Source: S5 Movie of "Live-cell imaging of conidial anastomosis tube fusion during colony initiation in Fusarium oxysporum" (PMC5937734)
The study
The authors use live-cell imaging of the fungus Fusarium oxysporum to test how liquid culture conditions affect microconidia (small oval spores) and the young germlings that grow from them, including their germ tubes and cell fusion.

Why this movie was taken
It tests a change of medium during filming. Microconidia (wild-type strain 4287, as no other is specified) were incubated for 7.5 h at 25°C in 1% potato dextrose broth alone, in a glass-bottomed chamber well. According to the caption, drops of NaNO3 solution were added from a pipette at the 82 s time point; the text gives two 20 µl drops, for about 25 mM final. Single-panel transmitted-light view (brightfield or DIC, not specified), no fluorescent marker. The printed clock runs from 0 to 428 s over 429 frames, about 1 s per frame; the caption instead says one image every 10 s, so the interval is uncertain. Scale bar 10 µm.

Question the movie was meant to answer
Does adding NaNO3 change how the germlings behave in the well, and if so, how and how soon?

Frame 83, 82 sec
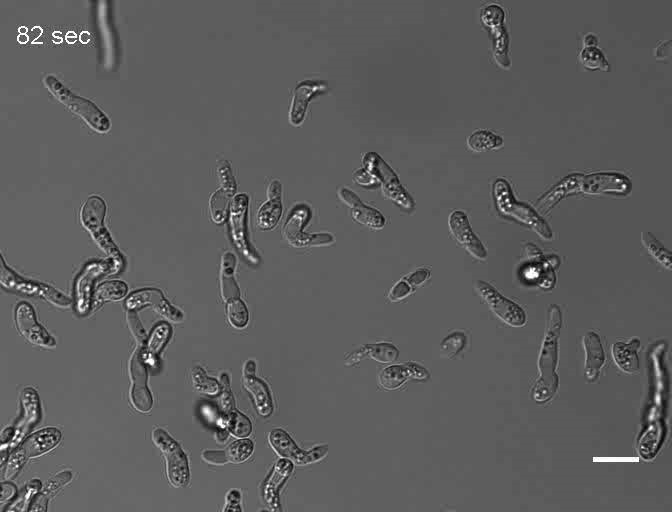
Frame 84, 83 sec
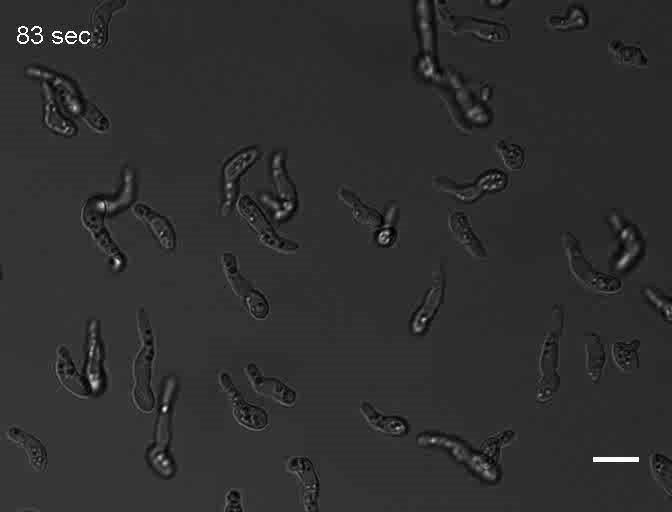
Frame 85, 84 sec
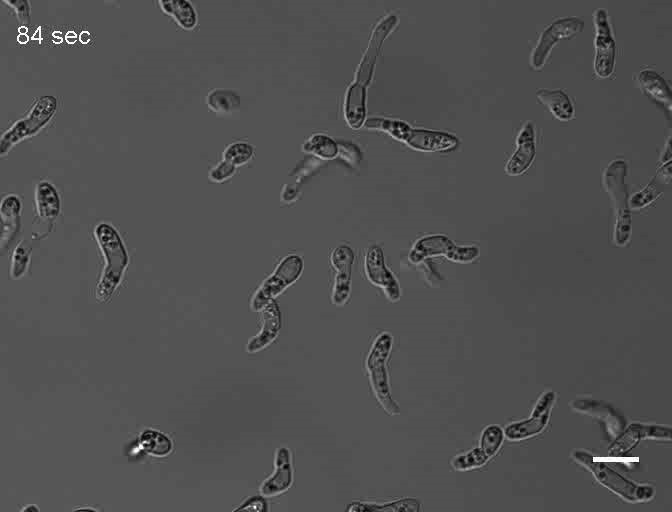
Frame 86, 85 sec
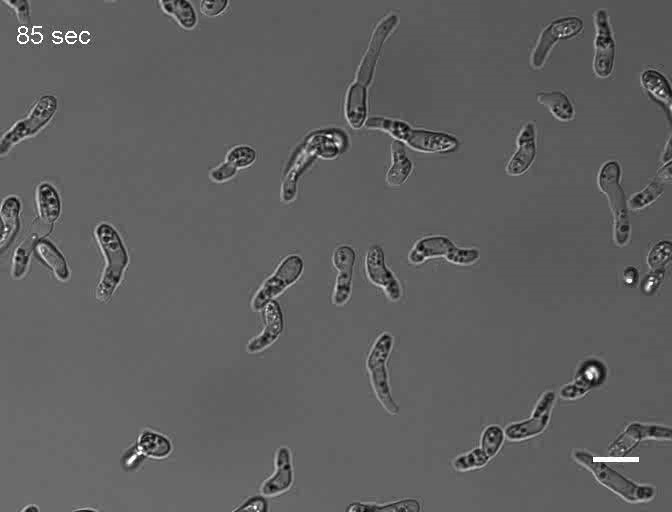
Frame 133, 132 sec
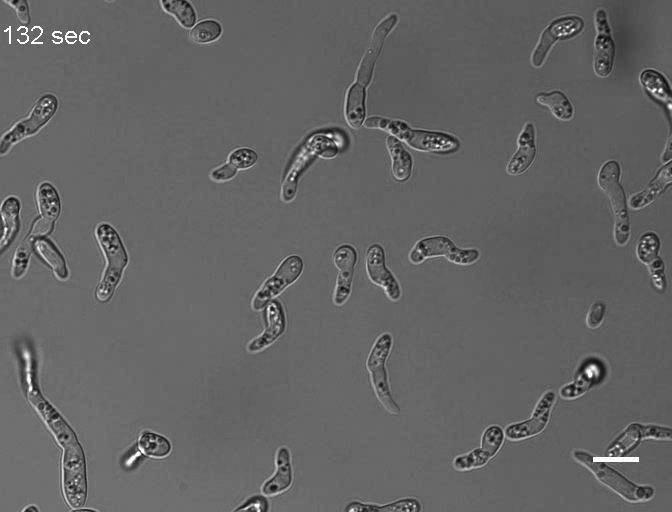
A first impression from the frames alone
Drifting germlings become anchored within about three frames of the nitrate drops, too fast for growth or gene expression. Seen: through frame 82 nearly every germling drifts and turns. From frame 86 about two dozen hold to well under a micrometre, and nearly all are still held at frame 429. Late arrivals also stop within a few frames. Established: added ions screen charge between a cell wall and glass, and this needs no new synthesis. Inference: the walls were already adhesive but kept off the glass by a barrier that the added solution removed, so adhesion could be switched by medium chemistry, not only by developmental stage. The same cells were not followed across the drops, so pipetting flow pressing cells down is still possible.

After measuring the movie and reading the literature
Floating fungal germlings stick to glass after salt
Young Fusarium germlings that had been drifting were found fixed to the glass within two to three movie frames of salt being dropped in, as the source paper itself reports, but the movie has no control drop and so does not show that the salt's charge is the cause.

The needed controls are absent: no water drop on floating germlings, no dead germlings, no wash-out, and the same cells cannot be followed across the drops. The cause is therefore inferred. The behaviour itself is clear in this one movie.

Before the drops germlings slide and turn. None of 67 tracked patches stayed within 1 µm over 20 frames, though only 67 of 276 could be tracked. Most of that travel is shared flow; about 3-4 µm of independent wandering remains. The drops replace the field. At frame 85, 87% of 30 tracked patches are already held; from frame 86, 36 of 36 stay within 0.5 µm, as do 11 of 11 whole bodies. Over the rest of the movie 30 of 39 patches moved less than 1 µm and nine moved 1.1-2.9 µm; the three I inspected were growth, droplets or one raised germling rearranging.

Two germlings sink into view 40-55 frames later and stay. One is steady at once; the other jitters for about 16 frames before becoming still, so the 'few frames' claim holds for only one. One small spore keeps roaming.

Some evidence weakens the contrast. Unadhered germlings in S1 move only about 1 µm per 20 frames, so much of the earlier drift is flow. Yet S1 still exceeds the 0.06-0.16 µm seen here, and germlings in S2-S4, with salt, are similarly still. S1 is older material, not a matched control.

The source paper reports this: germlings were 'immediately immobilised', too fast for nutrition, perhaps through surface charge. Many salts gave adhesion. The reader's barrier idea sharpens the authors' speculation but is untested. It is also incomplete: with salt from the start adhesion is about 2% at 2 h and 72% at 6 h, so fresh spores must first gain a suitable surface.

What is left as new is small: the numbers, the landing records, and 9 of 56 patches briefly held at frames 83-84 and gone at 85, which a field jump could explain. The true delay is uncertain, about 3 s by the clock or 30 s by the caption; one tip's growth weakly favours the latter. The stated stock would give about 0.07 mM, so a unit error is likely. Interest is low because the observation, speed and proposed cause are already in print.

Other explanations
1. Pipetting flow pressed germlings onto the glass. For: field replaced in frames 83-85; no control drop; same cells not followed. Against: 2/2 late arrivals settle and hold 40-55 frames later; in S1 germlings lying in the focal plane near the glass stay mobile. S4's water drops test detachment only. About 0.1.
2. Drift was only flow, and the flow stopped. For: most pre-drop displacement is shared; S1 germlings, also unadhered, move only about 1 µm per 20 frames, so much of the S5 contrast is flow. Against: the residual also collapses, from about 3 to about 0.1 µm, below S1's 0.8 µm; the free spore still moves. S1 germlings are older (12 h) and longer, so they are not a matched control. About 0.05.
3. Selection or field jump: floating cells swept off, already stuck ones moved into view. For: no common field. Against: 0/67 stationary patches before; 2/2 late arrivals hold. About 0.05.
4. Rapid active secretion or signalling. Not excluded; about 0.15 as a contributor.
5. pH or osmotic change. Several salts, including acidic ammonium ones, work, so pH alone is unlikely; osmotic effects are untested.

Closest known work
NEAREST: PMC5937734, the source (opened): same movie, same observation, same charge speculation. Left as new: only displacement numbers, the 9/56 patches briefly held at frames 83-84, the two landing records and the one free spore.
PMC10674310 (opened at passages): Aspergillus niger conidia bind more to cationic than anionic surfaces, electrostatics suggested; no live salt addition.
PMC4133339 (opened at passages): Staphylococcus adhesion to glass at three ionic strengths; bacterial, no live switch.
PMC8780837 (opened, searched for adhesion and NaNO3): F. oxysporum calcium signalling and fusion; no salt-adhesion switch in the passages returned.
PMC5698761 (abstract only): Bacillus spores on glass, extended DLVO model.
PMC4448906 (abstract only): Metarhizium conidial adhesion begins with hydrophobic forces.

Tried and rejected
Whole-cell segmentation linked few objects (8-12 per frame), replaced by patch tracking. First patch script gave no output. Two spore trackers failed; only a check is used, and its MSD is not used to fix the interval. Cross-correlation found no common field across 82-83 or 84-85. Body matching failed for 6/11 bodies over 160-429. Late-arrival patches at the lower left were lost in 3 of 4 tracks; the fourth ran to the end. Tip growth by eye: one S5 tip advanced about 4 µm over frames 91-429, about 0.8 µm/min at 1 s per frame or 0.08 at 10 s, against about 0.1 for one S2 germ tube; this leans toward 10 s on one cell each, so delays are given in frames. No repeated frames in S5; S1's repeats were removed, leaving 64 frames. 'Stops within a few frames' is rejected for one of the two late arrivals.

